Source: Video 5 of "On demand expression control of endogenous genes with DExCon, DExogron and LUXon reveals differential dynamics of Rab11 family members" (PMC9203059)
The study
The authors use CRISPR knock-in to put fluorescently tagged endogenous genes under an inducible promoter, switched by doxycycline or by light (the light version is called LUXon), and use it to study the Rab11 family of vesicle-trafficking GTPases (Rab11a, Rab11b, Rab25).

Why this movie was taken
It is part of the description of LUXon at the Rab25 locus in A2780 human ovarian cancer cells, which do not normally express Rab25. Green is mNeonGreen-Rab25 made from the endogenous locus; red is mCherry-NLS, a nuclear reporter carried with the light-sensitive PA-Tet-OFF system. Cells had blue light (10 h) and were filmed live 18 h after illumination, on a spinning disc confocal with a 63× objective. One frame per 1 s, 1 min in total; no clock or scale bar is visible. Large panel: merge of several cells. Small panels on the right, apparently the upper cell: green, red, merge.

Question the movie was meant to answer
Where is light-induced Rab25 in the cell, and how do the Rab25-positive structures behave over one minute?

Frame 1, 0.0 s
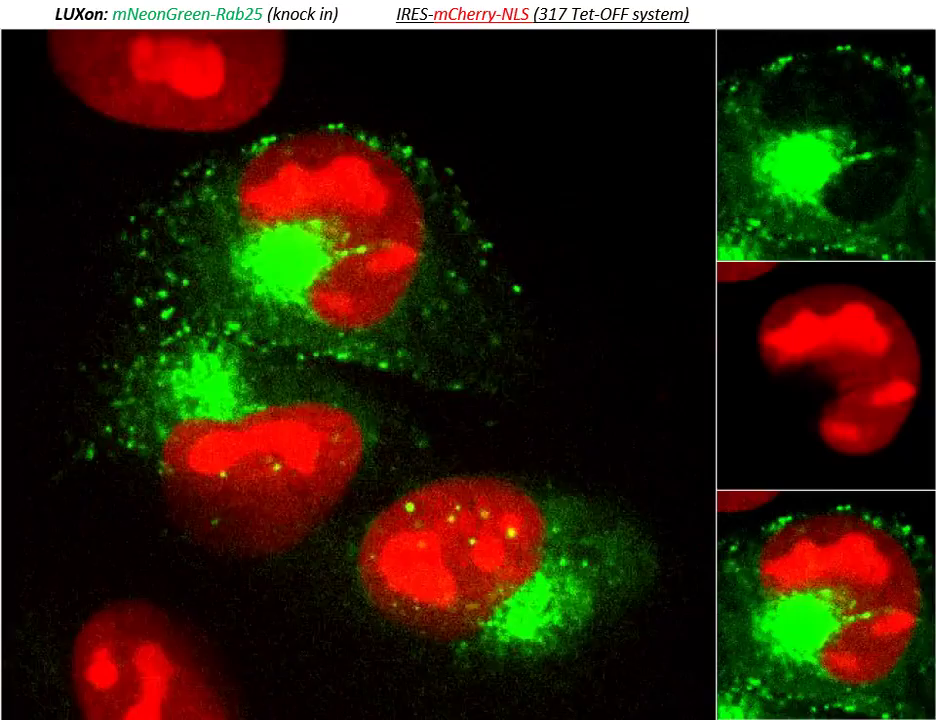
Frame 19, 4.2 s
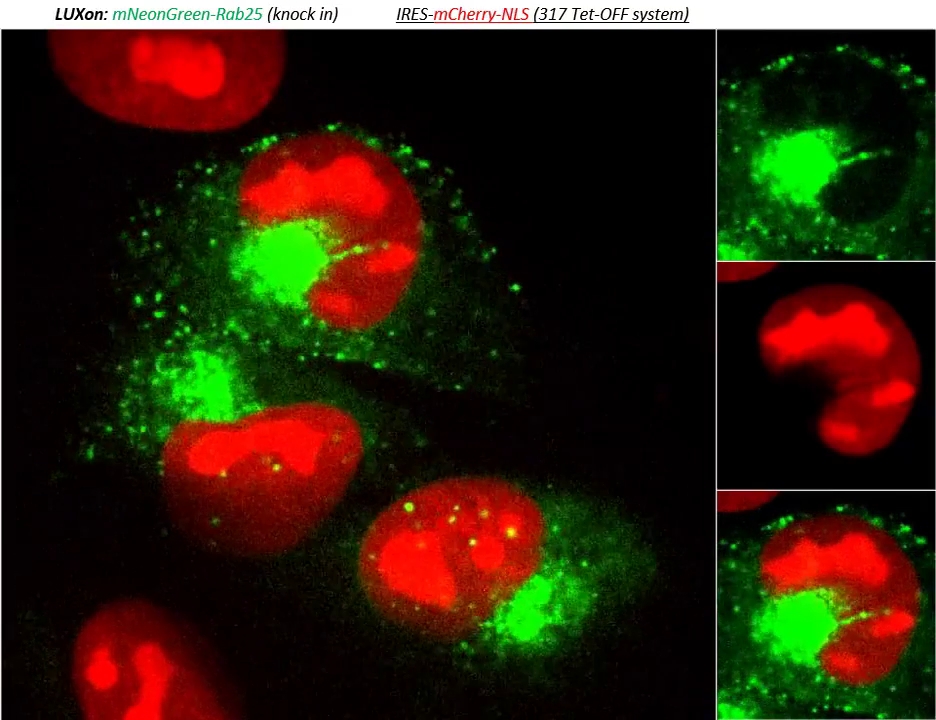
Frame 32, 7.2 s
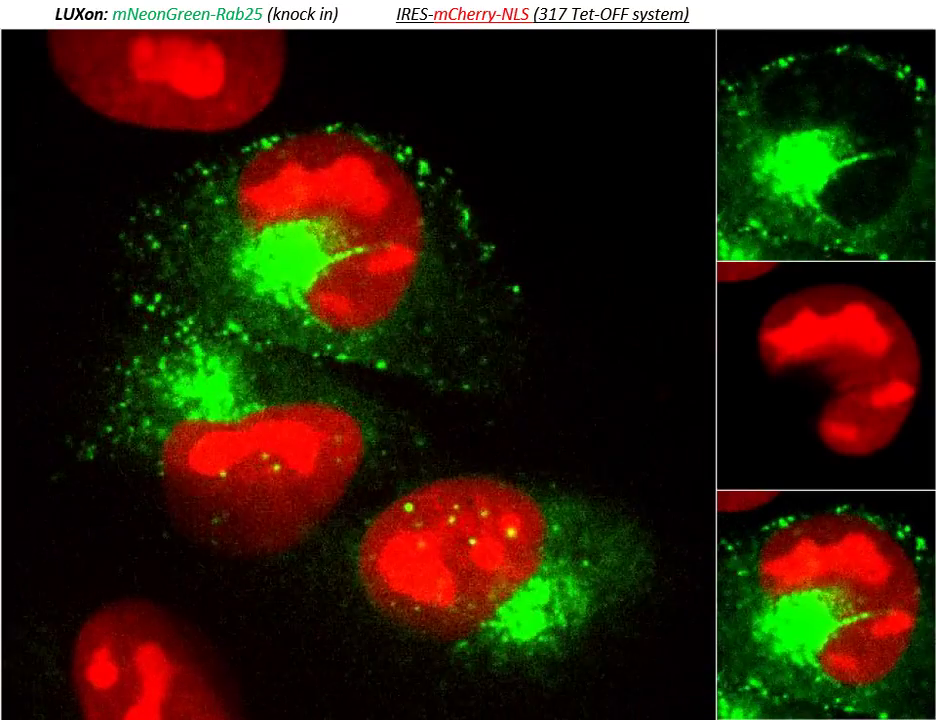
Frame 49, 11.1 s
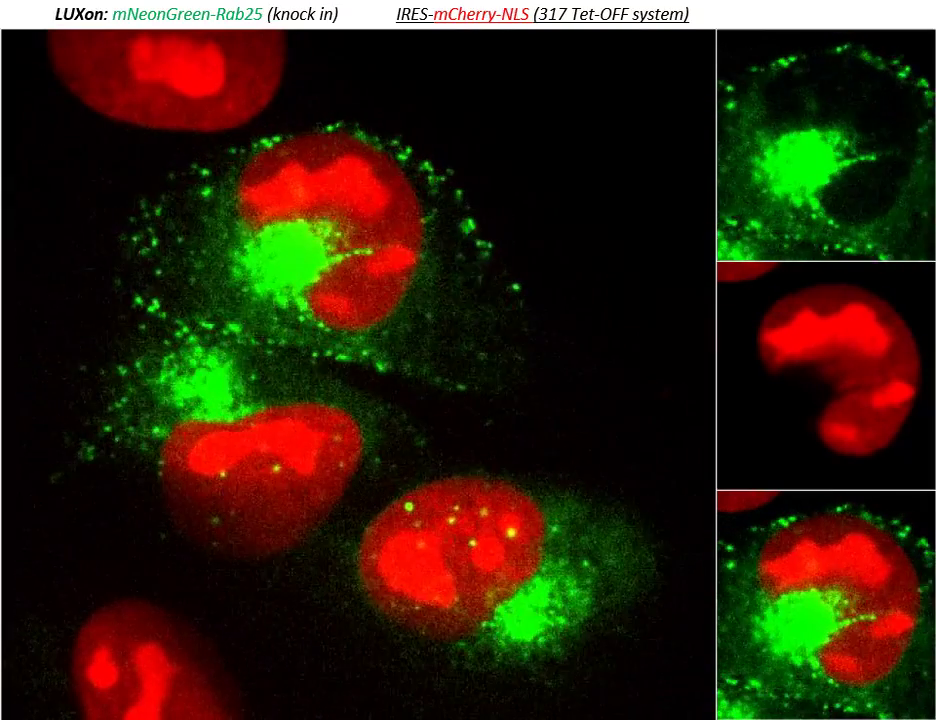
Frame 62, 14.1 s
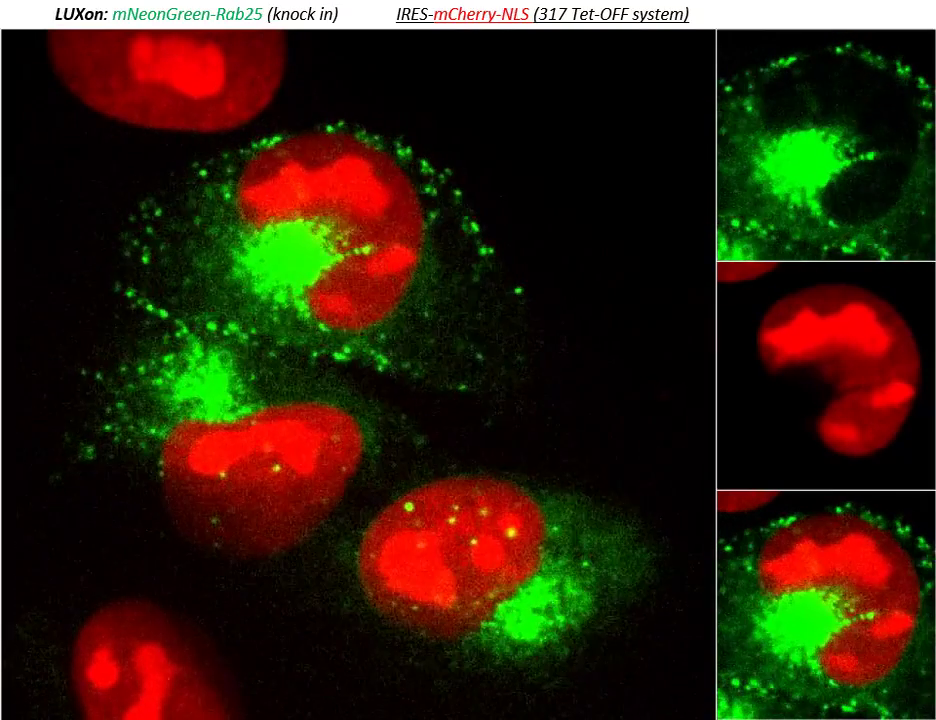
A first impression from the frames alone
A persistent Rab25 strand in a nuclear cleft repeatedly ends beside a nucleolus-like body. Seen: the strand occupies the cleft at nearly every sampled time, as a line (about 5-11 s, 32 s, 45 s, 57 s) or as beads with a gap (14-24 s, 53 s). Its outer end repeatedly lies beside the same compact mCherry-bright body near the far nuclear edge. The notes treat the strand as trafficking in a channel but do not mention this neighbour. Established: nuclear envelope invaginations often approach nucleoli and can contain cytoplasm, cytoskeleton and membranes. Inference: recycling membrane may occupy a lasting invagination that ends at a nucleolus, giving the Rab25 compartment a deep contact with the nucleus. The cleft could equally be a simple fold, and the body a nucleolus trapped beside it by chance.

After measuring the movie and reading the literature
Rab25 carriers file along a narrow nuclear groove
In one ovarian cancer cell, a changing file of Rab25-carrying membranes lies along a narrow gap or groove of the nucleus for a full minute, but it appears to pass a nucleolus-like body rather than end there.

No envelope, microtubule or nucleolar marker exists in this material, so what the channel is made of, what moves the carriers, and whether the bright body is a nucleolus are untested. What can be tested is persistence and geometry, in one strand in one of three Rab25-positive cells.

Persistence holds. In 62 of 62 distinct images the outer half of the strand is brighter than a parallel control line through the same nucleus, and drift is small. Nearer the compartment the same test passes in only 58%, because the control line touches the compartment's edge. The kymograph shows shifting beads and gaps rather than a fixed tubule; I did not track single carriers.

The ending is weaker. The bright tip lies a median 6.5 pixels from a compact mCherry-bright body. Dimmer signal continues along that body in 90% of images, but beyond it only 29% pass, so the movie alone does not show a crossing. A quarter of the nucleoplasm lies equally close to a bright body. One strand cannot show targeting.

The paper holds a partial test. Fig. 3H and Video 6 show the same cell in three dimensions. The compartment sits in a hollow on one nuclear face, and a streak leaves it, passes the body and runs to near the far nuclear edge, with a fainter fork nearer the body. Depth recovered from the rotation puts the streak mostly on the compartment side, 3-28 pixels under the estimated surface and 10-14 pixels, roughly 0.7-1 µm, from the body at its closest. This is coarse. The estimate uses maximum projections, a convex outline and assumed equal z scaling; the fitted path jumps at one place and may join two branches; the deeper inner part, and the mCherry dip of only 19%, fit a tube as well as a groove.

My reading, about 65%, is a file of carriers in a narrow groove on one face of a kidney-shaped nucleus, with the body as a bystander. A closed invagination touching the body keeps about 20%.

The authors describe less mobile Rab25 vesicles near nuclei and link them to nuclear envelope-associated endosomes; their kymograph concerns the two lower cells, and the strand is not mentioned in the passages I found. The nearest paper I opened shows Rab7 late endosomes in nuclear invaginations, often touching nucleoli; reviews describe invaginations meeting nucleoli and containing microtubules. What is left as new is a single Rab25 example of a known arrangement. Video 6 is not an independent repeat, and Videos 1, 3 and 8 cannot test it.

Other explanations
1. Closed type II invagination (tube) holding Rab25 endosomes and abutting the nucleolus. For: 2D neighbourhood; mCherry falls only about 19%, so nucleoplasm lies above or below; part of the streak is up to 28 px under the estimated surface; a fainter fork runs nearer the body. Against: measured approach about 0.7-1 µm, and the streak continues past the body. About 20%.
2. Vesicles wholly above or below a smooth nucleus. For: outer part only 3-4 px deep, weak mCherry dip. Against: red dip follows the strand, and the inner part is 20-28 px under the hull. About 12%.
3. Artefact (bleed-through, drift, compression, repeated frames). Against: green-specific, changes between distinct images, small drift, also in a separate z-stack. About 3%.
4. Targeting of the groove to a nucleolus, additional to any of these: one strand only, and a quarter of nucleoplasm is equally near a body. Not testable here.

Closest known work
Nearest opened: PMC5362417 (passages). Rab7 late endosomes enter nuclear envelope invaginations in cancer and stromal cells and 'often came in close contact with nucleoli'. Same: endosomes in nuclear recesses near nucleoli. Differs: Rab7 late endosomes, with an envelope marker (SUN2). Left as new here: one Rab25-positive file, filmed at 1 s intervals for 1 min, without an envelope marker.
PMC9243388 (review, opened): invaginations associate with nucleoli in many studies (Bourgeois 1979; Fricker 1997, others), can contain microtubules; the centrosomal region is reported close to major invaginations in granulocytic cells.
PMC7563309 (review, opened): invaginations are often near nucleoli; an intact microtubule network is needed for late endosome entry.
PMC8363911, PMC10415338 (abstract openings only): the VAP-A/ORP3/Rab7 route.
No Rab11- or Rab25-positive file of this kind turned up in the searches, which cover titles and abstracts only.

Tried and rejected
Treating the strand as a fixed tubule: the kymograph shows shifting beads and gaps; carriers were not tracked individually. Treating the body as the end point: dim carriers run alongside it and the Video 6 streak passes it. A red-channel cleft outline at level 60 does not follow the strand: the gap is under-resolved or covered by nucleoplasm. The first body-distance calculation failed (wrong row offset, error), as did the same step in a check, which printed nothing; it was redone in a check. A check's tip threshold sometimes picks signal at the far nuclear edge (maximum x 198).

